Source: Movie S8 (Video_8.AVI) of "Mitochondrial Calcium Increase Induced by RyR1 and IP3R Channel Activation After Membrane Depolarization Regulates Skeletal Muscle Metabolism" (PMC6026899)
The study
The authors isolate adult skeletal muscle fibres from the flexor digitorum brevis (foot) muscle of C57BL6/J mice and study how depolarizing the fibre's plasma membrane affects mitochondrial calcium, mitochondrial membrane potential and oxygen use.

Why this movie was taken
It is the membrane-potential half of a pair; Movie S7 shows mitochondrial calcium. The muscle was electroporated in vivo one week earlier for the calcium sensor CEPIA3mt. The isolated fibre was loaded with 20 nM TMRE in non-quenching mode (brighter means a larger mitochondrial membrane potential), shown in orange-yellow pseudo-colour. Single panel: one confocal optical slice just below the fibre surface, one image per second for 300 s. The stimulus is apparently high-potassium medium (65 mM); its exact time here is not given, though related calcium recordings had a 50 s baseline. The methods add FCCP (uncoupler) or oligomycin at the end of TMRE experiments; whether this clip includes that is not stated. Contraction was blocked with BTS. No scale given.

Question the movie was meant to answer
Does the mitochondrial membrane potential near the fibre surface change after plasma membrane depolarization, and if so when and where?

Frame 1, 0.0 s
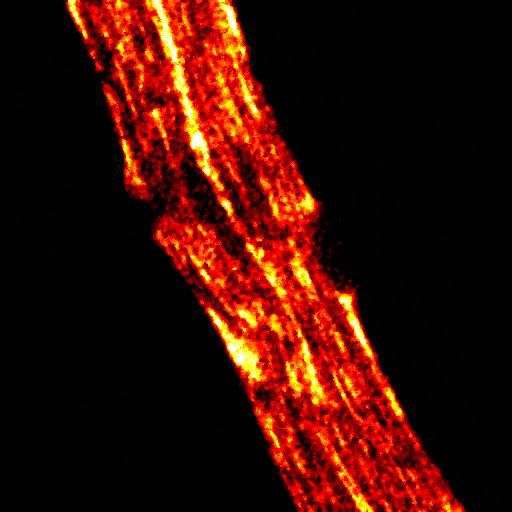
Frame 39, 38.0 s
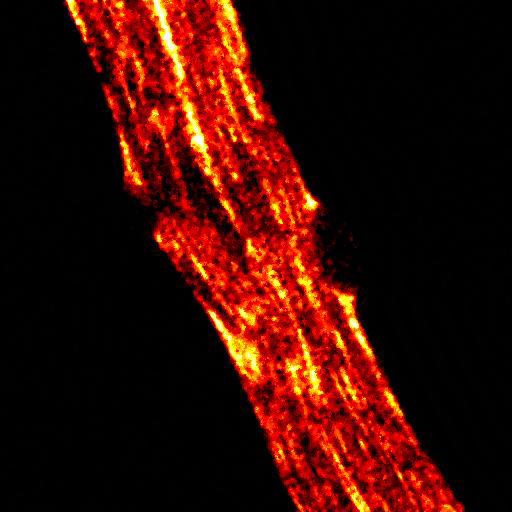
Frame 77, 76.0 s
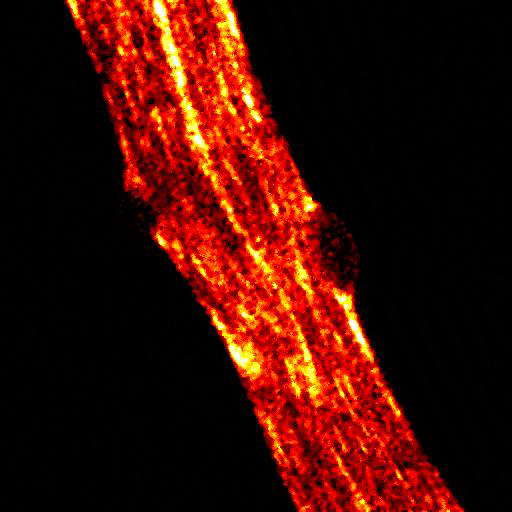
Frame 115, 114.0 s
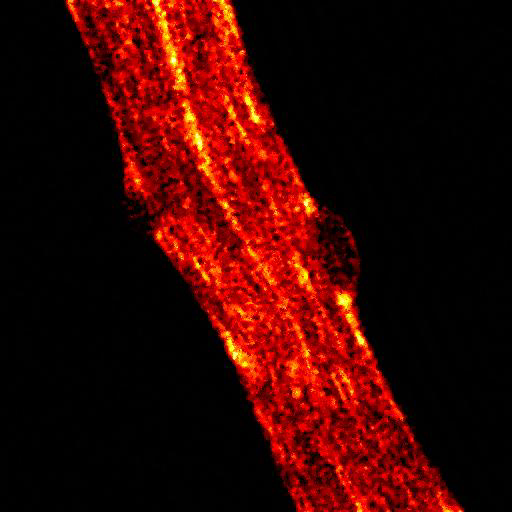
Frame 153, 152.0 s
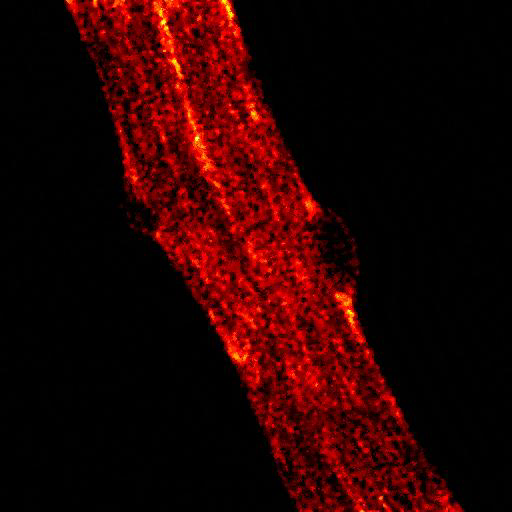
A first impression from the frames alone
TMRE moves from mitochondria into cytosol before the fibre loses any dye. Seen: from about 44 s the spaces between columns gain TMRE while columns dip slightly and the fibre total stays level or rises. The notes put the column-to-gap ratio at about 3.5 at rest, 2.5 at 76 s and 2.1 at 114 s. Established: sarcolemmal depolarization alone should lower cytosolic and matrix dye together, so a cytosolic gain points to release from the matrix. Inference: a modest, fibre-wide mitochondrial depolarization accompanies the start of the calcium rise in the paired movie. A readout of mean TMRE would miss it, or even read it as no change.

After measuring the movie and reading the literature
Mitochondrial dye fills gaps before fibre dims
In one stimulated mouse muscle fibre, a voltage-sensitive dye builds up between the mitochondria some 35-40 s before the average brightness starts to fall, probably because mitochondria release it, but part of this drift had begun before the stimulus.

The claim first, with its limits. In one fibre, the only TMRE movie available, dye accumulates between mitochondrial columns before the fibre's mean TMRE falls. An unstimulated control is missing, and the best substitute, extrapolating the pre-stimulus trend, goes partly against a stimulus-driven cause: it predicts about 40% of the gap gain and 70% of the fall in column/gap ratio by 90 s.

What is seen. Gap brightness goes from 76 to 123 by 85-95 s, while the fibre mean first rises about 7%. Gaps gain more than 5% in 24 of 24 blocks, but only 13 of 24 exceed their own pre-trend; the ratio falls in 22 of 24. The gain is strongest mid-fibre and weak at both ends. Columns do not dip early, as the first reader thought: unclipped ones brighten slightly and turn down at 75 s. A bulge almost free of calcium sensor also fills.

Is it optical? The paired calcium movie is the same fibre in register. Its fine contrast drops about 12%, against 29% for TMRE, and TMRE loses more contrast in 21 of 24 blocks. Focus may add a little but cannot be the main cause.

What it means. A dye model shows that surface depolarization alone lowers matrix and cytosol together, so a cytosolic gain points to release from the matrix. A mitochondrial fall near 20 mV gives the right direction, but predicts more early matrix loss than seen and no rise in total; partial self-quenching could reconcile this and is untested. Display offset and gamma change the size of the gain (x1.18 to x1.93) but not its sign. Release from matrix is likely (0.75). Its trigger, whether potassium, calcium uptake or light, is not shown.

Timing does not settle it. Gap TMRE bends at 37 s (32-42), the ratio at 25 s (18-42), calcium at 39.5 or 47 s depending on the mask, and the supplement gives 50 s for potassium. I withdraw the statement that dye and calcium start together.

The paper reports later TMRE loss and an interior increase, without separating matrix from cytosol in what I read. Its Fig 6F shows gains in mitochondria-shaped structures, which cytosolic dye alone does not explain. Fig S4 could not be viewed. Release of TMRM from depolarizing mitochondria is known in mouse myotubes (PMC4244163). What is left is one more instance, useful as a caution about mean TMRE.

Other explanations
1. Light-driven or handling-related mitochondrial depolarization already under way: 0.25 as main source, about 0.6 as contributor. For: pre-trend accounts for about 70% of the ratio fall and 40% of the gap gain by extrapolation; 11 of 24 blocks do not exceed their pre-trend. Against: gap slope steepens about 4.4-fold at 36.5 s; gap at 50 s is 95.7 against 85.2 predicted. It is still release from matrix.
2. Partial self-quenching despite 20 nM dye: about 0.4 as contributor. For: fibre total and columns brighten before falling. It still requires matrix release. No direct test.
3. Defocus or z-shift: 0.05. Fine contrast falls 0.34 to 0.24 in TMRE but 0.33 to 0.294 in CEPIA; 21 of 24 blocks lose more TMRE than CEPIA contrast. Against my reading: CEPIA contrast does fall about 5-12%, so a small optical part is possible, and 3 of 24 blocks go the other way.
4. Sarcolemmal depolarization alone: 0.03 for the gap gain; likely contributes to later loss.
5. CEPIA bleed-through: 0.02. After FCCP TMRE falls to a few percent while CEPIA stays visible.
6. Swelling or shape change: 0.05; could add to the bulge signal.

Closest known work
Nearest: PMC4244163 (opened), TMRM in mouse myotubes. Same: dye partitions between cytosol and matrix and leaves depolarizing mitochondria; nuclear signal followed as mitochondria-free. Differs: light-induced reversible flicker, no K+, no lasting repartition, cultured myotubes.
PMC6026899 (source, opened): same movie; reports late loss only.
PMC4942067 (passages opened): plasma-membrane potential and slow dye movement distort non-quench TMRM. Same caveat; beta cells.
PMC4178183 (passages opened): TMRE in adult mouse FDB fibres with local FCCP; no cytosolic readout in passages read.
PMC3424764, PMC3115691, PMC2132882: not in the open collection, untested.
Left as new: only that this pattern is visible in this K+-stimulated adult fibre and precedes the fall in mean TMRE.

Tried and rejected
- TMRE-only masks: replaced by re-drawn and calcium-channel masks; same direction.
- R+G+B sum as CEPIA intensity: not monotonic, gave a false contrast fall; replaced by inverting an assumed Fire table (median residual 1.4).
- First dye simulation unstable, discarded; replaced by a check.
- My earlier claim that dye release and calcium start together within error: withdrawn. Block bootstrap gives gap 37 s (32-42) but unclipped calcium columns 47 s (46-49); calcium onset depends on the mask (39.5 s for fibre mean).
- My earlier view that a match to a 20 mV fall was good: weakened, matrix loss is smaller than modelled.
- 'Fibre-wide' and 'columns dip': narrowed. Defocus, bleed-through and repeated frames rejected as main causes.

